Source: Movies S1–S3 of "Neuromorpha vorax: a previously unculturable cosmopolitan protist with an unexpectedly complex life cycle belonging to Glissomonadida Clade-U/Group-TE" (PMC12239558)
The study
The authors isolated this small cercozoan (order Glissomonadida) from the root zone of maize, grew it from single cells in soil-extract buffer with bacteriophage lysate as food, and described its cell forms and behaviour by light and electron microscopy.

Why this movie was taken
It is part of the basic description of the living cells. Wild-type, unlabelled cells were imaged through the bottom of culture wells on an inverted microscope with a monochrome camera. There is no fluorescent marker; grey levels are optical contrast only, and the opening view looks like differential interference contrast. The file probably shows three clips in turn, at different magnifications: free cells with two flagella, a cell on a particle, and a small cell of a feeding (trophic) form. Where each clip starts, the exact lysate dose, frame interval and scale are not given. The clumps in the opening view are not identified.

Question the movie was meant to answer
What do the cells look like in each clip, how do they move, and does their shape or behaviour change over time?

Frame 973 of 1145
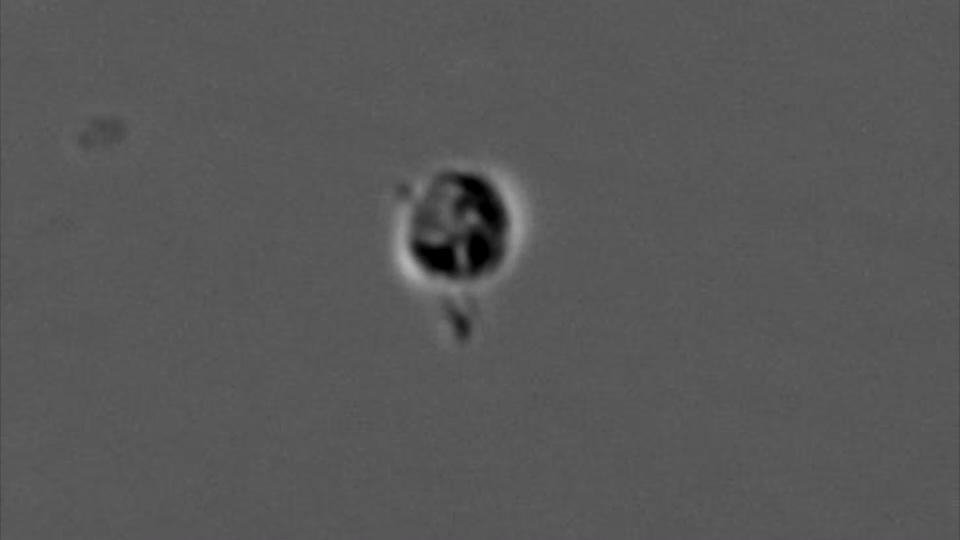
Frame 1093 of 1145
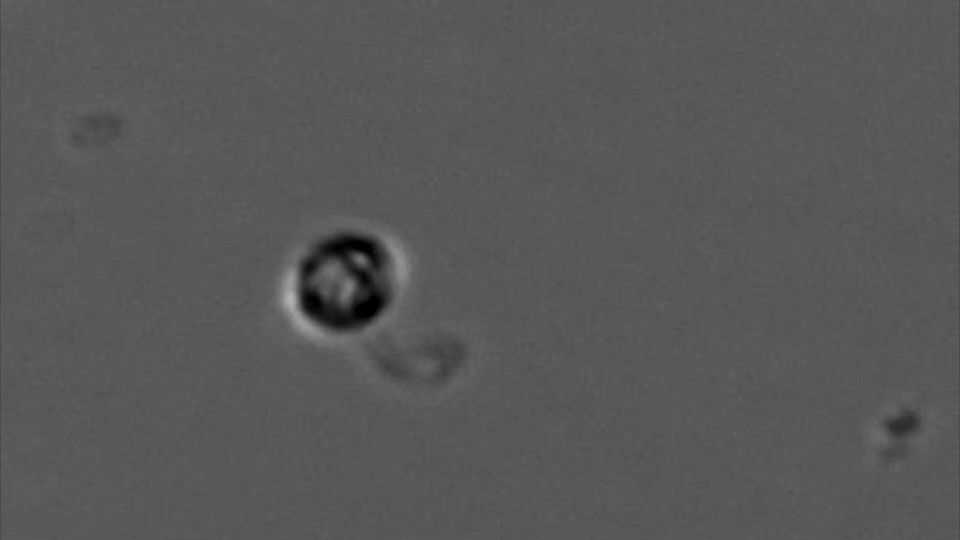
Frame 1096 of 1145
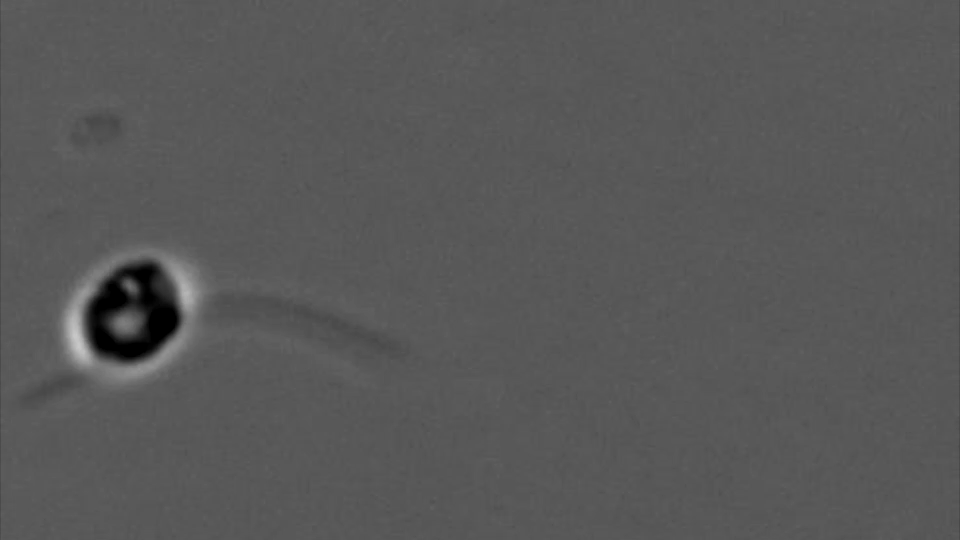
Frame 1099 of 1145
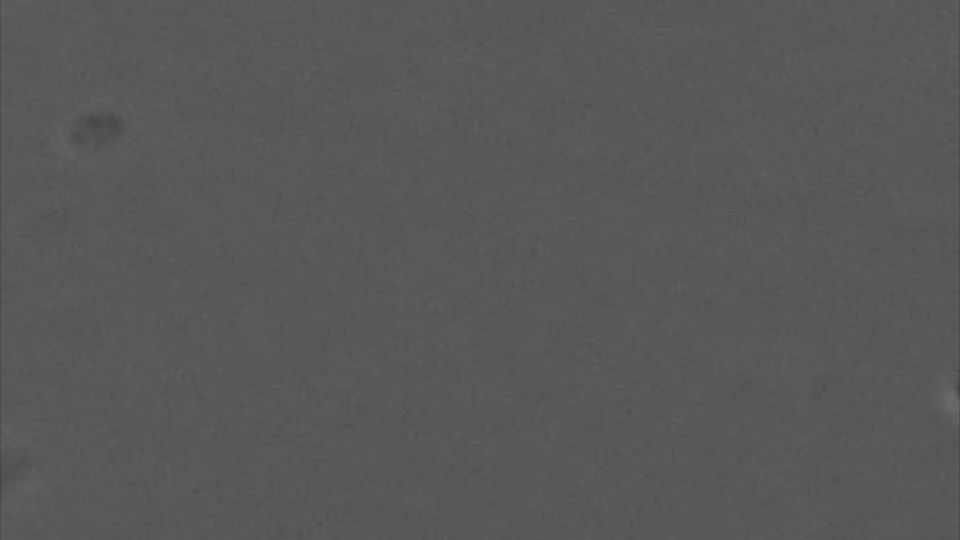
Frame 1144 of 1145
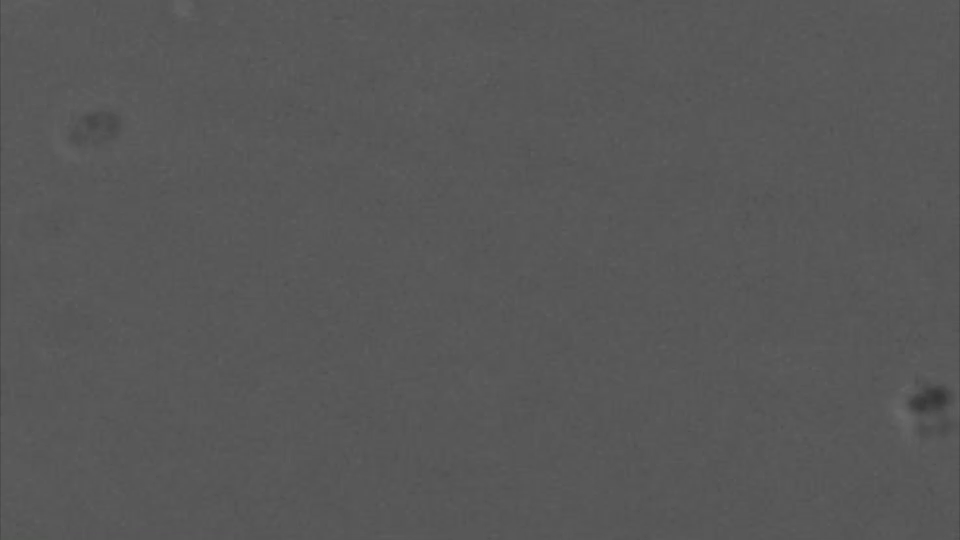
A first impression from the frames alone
The flagellar end acts as a mooring: the cell is thrown out and back on a tether before leaving. Seen (notes 11 and 12): the body moves out by up to about two diameters and returns three times, while the far end of the long flagellum stays near one place. At departure the body lies about one flagellar length from that place. Inference: the distal flagellum adheres to the floor and must be released before the cell can leave. Alternatives are local flow pushing a passively moored cell, since a loose fleck often moves the same way, or flagellar beating undersampled at 100x. A tip-specific anchor would differ from the length-wise grip inferred in the gliders.

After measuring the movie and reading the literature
Converting cell is moored by its flagellum's end
In one cell of a small soil protist turning from its feeding form back into its moving form, the outer part of a long flagellum-like thread stayed on one spot for about four minutes while the body moved around it, and the cell then left with that thread stretched out from the spot.

The tests that would settle this, contact imaging, tracer beads and real-time recording, cannot be run on the file. The one flow test available did not clear the self-driven reading. What remains is a firm observation in one cell and a partly supported explanation.

The third clip follows a small feeding cell that loses its filopodia, rounds up, grows thin processes and leaves. From 1037 to 1095, about four minutes, a long process crosses one floor position near (426,361) in 24 of 24 distinct images while the body centre varies with an SD of 66 px in x. In the body's own frame the best cover is 71 per cent; re-pairing processes with other body positions gives 46 per cent, and 0 of 500 draws matched. Dropping the three large swings leaves 21 of 21. At departure the body is about 300 px away and the far end of the process about 20 px from the spot. The mooring is seen; adhesion is inferred from it.

The interpretation needs narrowing. Each of the three rightward throws is one sample, since images are 10 s apart. The contact is not shown to be the tip: in left-hand images the process runs past the spot and hooks back, and without tolerance no single pixel is covered in all 24 images. A stuck distal stretch of some 2-3 um fits better; the scale is inferred from the published cell size. That release must precede departure is untested.

Several measurements go against a self-driven tug on a flagellum. A loose fleck stepped with the body (x r=0.85, y r=0.78, n=8). Without the three large steps the x correlation falls to 0.17 but y stays at 0.78 (n=5). The fleck also moved while the body was still and after the cell had gone, so flow is neither shown nor excluded. The dark bead at the end of the process resembles a filopodium, although slow regrowth, length and trailing at departure favour a flagellum. In S4, 0 of 2 converting cells showed a lasting fixed spot, though segmentation there was poor. So 1 of 3 converting cells was moored, and no general step of conversion is claimed. A crawler in S2 is tied to a particle, which is related but different.

The paper reports the conversion and the trailing flagellum's contact in gliding, but no tether appears in the passages read or in Figs 2-4; the supplementary figure images could not be opened. The nearest paper opened is a review in which flagellates attach by a flagellum and some circle about it. What is left as new is one glissomonad cell doing so while changing form: a modest new case of a known kind.

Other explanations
1. Flow or vibration pushing a moored cell. FOR: fleck and body steps agree, x r=0.85 (n=8, one-sided p 0.007-0.010), y r=0.78 (p=0.016). AGAINST: without the 3 large steps x r=0.17 (n=5, p=0.39), though y stays at 0.78 (n=5, p=0.05); x positions correlate only 0.36 (n=9); the fleck stepped 12-125 px with the body still and about 60 px after the cell had gone. Not excluded, about 0.4. Explains the driver, not the mooring.
2. Undersampled beating or swimming without attachment. FOR: 10 s interval. AGAINST: 0 of 500 and 0 of 400 null draws. About 0.05.
3. The tie is a filopodium, not a flagellum. FOR: dark end-bead; paper says filopodia carry moving swellings. AGAINST: old filopodia gone by about 621; slow growth from about 752 to about 180 px; trails at departure. About 0.2.
4. Brownian motion on a tether. Own estimate about 1.4 um rms per axis per 10 s for a 4.6 um sphere; 8-10 um steps too large. About 0.05.
5. Stage drift: excluded.

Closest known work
Nearest: PMC12423646 (opened), a review: many flagellates attach when foraging, some by a flagellum; some telonemids may attach by the smooth flagellum and circle while beating the other. Same: a flagellum as mooring with the body moving about it. Left as new: one glissomonad, during a feeding-to-gliding change.
PMC6282753 (opened): known glissomonads glide on the posterior flagellum only. Same: floor contact of that flagellum. Differs: moving contact, no tether.
PMC6133090 (opened): Sandonina glide on the posterior cilium, often jerkily; no tether in the passages read.
PMC3514243 (opened): Reticulamoeba flagellate settles and resorbs flagella, the reverse change; no mooring found.
PMC9544060, PMC2621209 (opened): Bodo saltans; passages read do not describe tip attachment. Its well-known jumping while held by the posterior flagellum is from memory, not verified.

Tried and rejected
First fixed-point script gave no output, rerun at half resolution. Stage drift rejected. Unattached beating rejected, also without the swings. Tried to reject flow: could not. Looked for a repeat in S4: 0 of 2 cells, weak test. The 1001-1031 window, first used as a negative control, is uninformative because the body is still. Ten literature searches; those on attachment mostly returned trypanosome or bacterial papers.

